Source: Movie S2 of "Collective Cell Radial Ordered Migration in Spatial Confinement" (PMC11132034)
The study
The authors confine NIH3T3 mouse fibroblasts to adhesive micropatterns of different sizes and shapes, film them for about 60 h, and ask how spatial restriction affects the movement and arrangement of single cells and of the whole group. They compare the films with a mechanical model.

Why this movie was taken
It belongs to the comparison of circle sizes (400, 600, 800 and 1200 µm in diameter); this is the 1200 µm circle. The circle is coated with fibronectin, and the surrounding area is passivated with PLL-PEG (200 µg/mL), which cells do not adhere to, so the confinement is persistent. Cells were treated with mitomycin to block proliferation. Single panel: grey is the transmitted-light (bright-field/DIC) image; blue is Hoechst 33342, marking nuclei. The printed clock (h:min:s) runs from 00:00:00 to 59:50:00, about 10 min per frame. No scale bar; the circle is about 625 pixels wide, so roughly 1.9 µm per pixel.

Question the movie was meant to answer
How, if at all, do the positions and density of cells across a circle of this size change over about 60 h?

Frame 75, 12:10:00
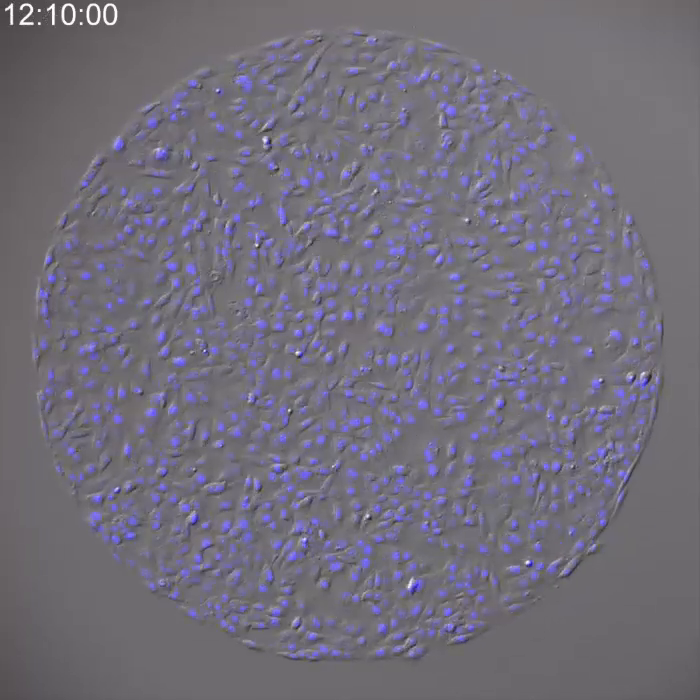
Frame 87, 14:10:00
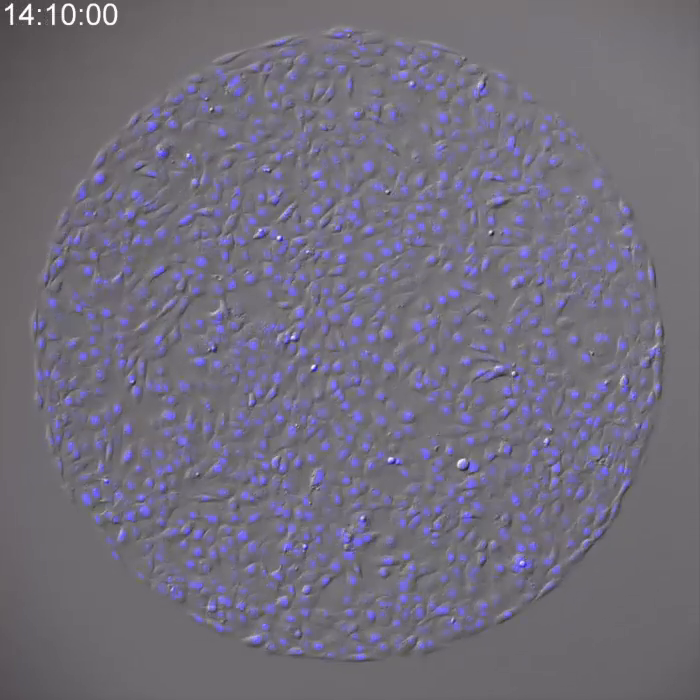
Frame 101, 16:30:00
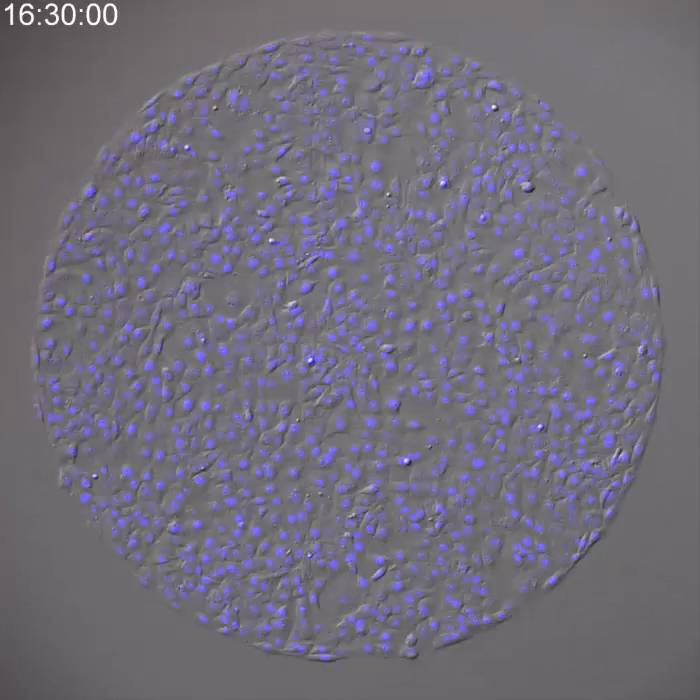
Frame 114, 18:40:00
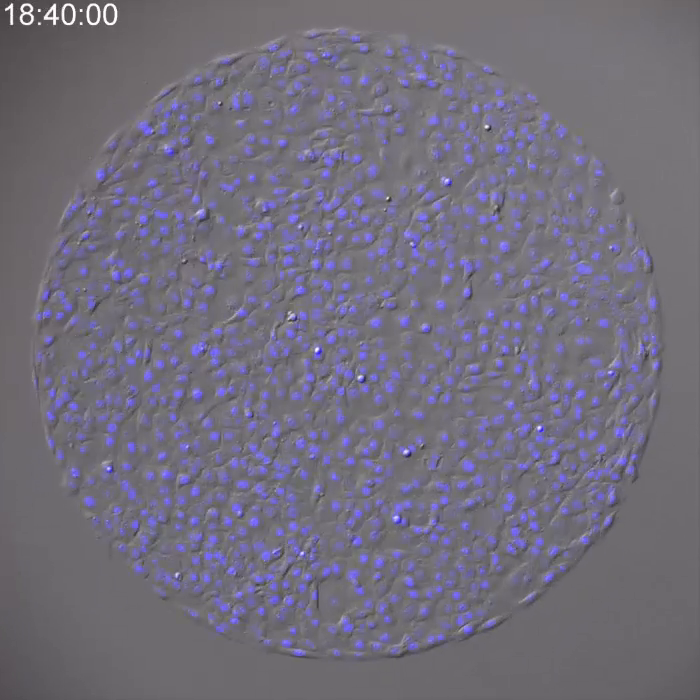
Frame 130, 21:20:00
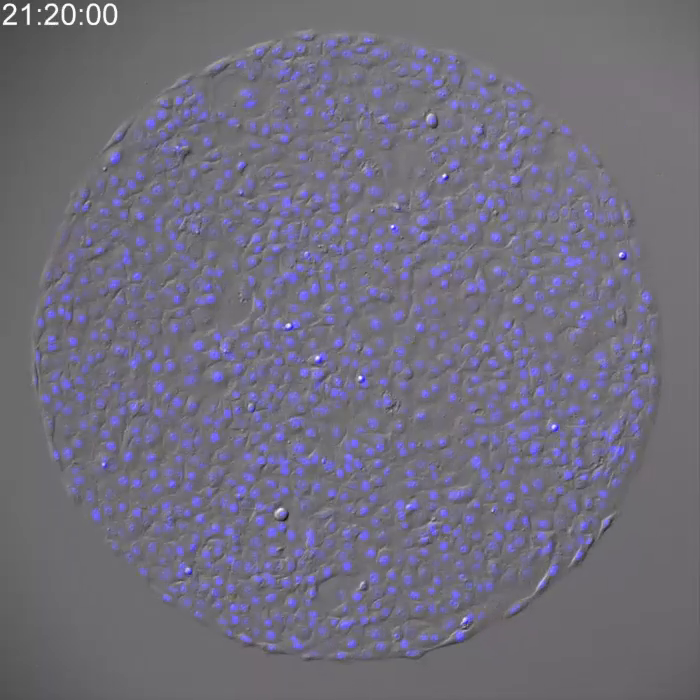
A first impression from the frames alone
Disc-wide change from motile spindles to compact cells at nearly constant density, shortly before the rim starts to thin. Seen: spindles are common at 11:50-12:10, rarer by 15:10-16:50, and the interior is mostly a cobblestone of compact cells by 20:20, in all regions at about the same time. Earlier measurements give speed falling from about 14 to 8-9 µm/h by 21:20 (later about 3) with little change in interior density, and rim thinning first clear at 18:40. Inference: slowing without crowding points to a change in cell state (stronger cell-cell adhesion, lower polarity, matrix build-up, medium depletion or mitomycin-induced arrest) rather than density-driven jamming. The order suggests the edge gradient needs the slow, cohesive state; coincidence is not excluded.

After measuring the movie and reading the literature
Confined fibroblasts round up and slow without crowding
In one large adhesive disc, division-blocked fibroblasts gradually lost their spindle shape and then slowed about four-fold, with little change in interior crowding over the first day; why they do so was not tested.

The cause of the change, and whether it is needed for the edge gradient, could not be tested: there is no replicate of this disc, no untreated control and no adhesion perturbation apart from one calcium-free film.

What is seen is clear in the single 1200 µm disc. Cells first spread and elongate, speeding up from 9 to 19 µm/h by 6-8 h. They then become compact and slow, to 9.5 µm/h at 24 h and about 5 at 40 h. Nuclear elongation and image texture fall over the same period and isolated nuclei enlarge. The passage is gradual. All 24 regions slow, and shape changes before speed in 21 of 24, with 2 ties and 1 reversal. Rim texture changes less and later, and nuclear elongation rises again after 40 h.

Crowding is a poor explanation in this disc. Interior density rises 8-9% at most by 22 h, and neither regional timing nor single-cell speed shows a detectable link to local density, although 24 regions would miss a weak one. In the 400 µm disc the centre does crowd during slowing, so density independence is claimed only here.

The proposed order is only partly right. Outer-rim drift is not detected before 12 h and is significant at 16-20 h, when speed is still 79-69% of peak. The 400 µm disc shows drift at 12-18 h at 84% of peak speed. A slow state is thus not a precondition. The paper's plots put rim order still earlier, at about 10 h or before. Rim density dips at 4-8 h and recovers, so thinning is firm only from 24 h.

Loss of the spindle state is a possible correlate of inward movement. In 3 of 3 discs with a transition, drift becomes significant during or after it, including the calcium-free disc, where flattening is late (about 50-58 h) and drift reaches 1.34 +- 0.23 µm/h at 54-60 h. The stirred disc has no transition. Each condition is one film, shape in the calcium-free film was judged by eye, and some noisy early rim values disagree.

The paper plots falling displacement and the late calcium-free order, but the text read does not describe the shape change. Published mitomycin-treated MDCK sheets depend on density instead. What is new is modest: a measured shape-then-speed sequence in one fibroblast disc. Replicate discs with and without mitomycin, and calcium restored at a chosen time, would decide.

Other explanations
1) Crowding: interior +8-9% only and no local relation in Movie 2; but in Movie 1 the centre goes from 865 to 1,128/mm2 between 6 and 21 h, so crowding is not excluded there. About 0.15 as main driver in Movie 2; a global confluence threshold reached by spreading is not excluded. 2) Mitomycin arrest: nuclear enlargement in 2 of 2 labelled discs fits; late Ca-free flattening and an already slow stirred disc argue against a drug clock alone. Untested, about 0.3 as contributor. 3) Matrix build-up or contact maturation: fits the Ca-free delay; untested, about 0.4. 4) Medium depletion: stirring returns the same medium, so not tested. 5) Hoechst or light toxicity: not tested. 6) Image artefact: nuclear shape, texture and tracked speed agree in Movie 2, and optical flow matches tracking in Movie 1; below 0.03. 7) Falling random motility lets a constant drift build a gradient: 2 h diffusivity falls from 108 to 7.5 µm2/h, but drift is not detected before 12 h, so not sufficient alone; a drift below about 0.5 µm/h would be missed.

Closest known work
Nearest opened: PMC11132034 (source; opened): same discs, falling MSD plotted and inward order reported. PMC5990758 (opened, passages only): mitomycin-treated MDCK strips, in which velocity depends on density and migration is steady for a day or more; same drug, but expanding epithelium and density-controlled. What is left as new: the quantified shape-then-speed sequence and its lack of a detected local density relation, in one fibroblast disc. PMC6761181 (abstract only; full read refused): transient mitomycin lowers corneal fibroblast migration and alters matrix, so a drug effect of this direction is known. PMC11226658 (abstract only): shape-driven jamming in synthetic mimics. Slowing of ageing monolayers by adhesion maturation (Garcia 2015) is recalled, was not found by search, and is only a lead.

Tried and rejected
First segmentation script returned nothing, rewritten. One sharp transition: rejected, speed falls continuously from 8 to 40 h. Dependence of transition time on density or radius: not found. Rim thinning at 18:40: weakened by the 4-8 h dip. One speed threshold for inward order: rejected, since speeds at first significant drift were about 7, 14.5, 14 and 10.6 µm/h (stirred, 400, 1200, Ca-free). My earlier count of 4 of 4 discs is narrowed to 3 of 3, because the stirred disc has no transition. Tracking in Movie 1 gives a later significant drift (0.85 +- 0.54 at 12-15 h; 1.26 +- 0.47 at 15-18 h) than optical flow. Mid-disc drift swings of -2.19 +- 0.77 (4-8 h) and +1.36 +- 0.69 (8-12 h) at 200-400 µm show the early noise. Movie 1 nuclei drop from about 130 to 94, so late densities there are biased by overlap or loss. Sector-by-sector link of shape to rim thinning, Movie 5 speeds, and manual recounting were not done.

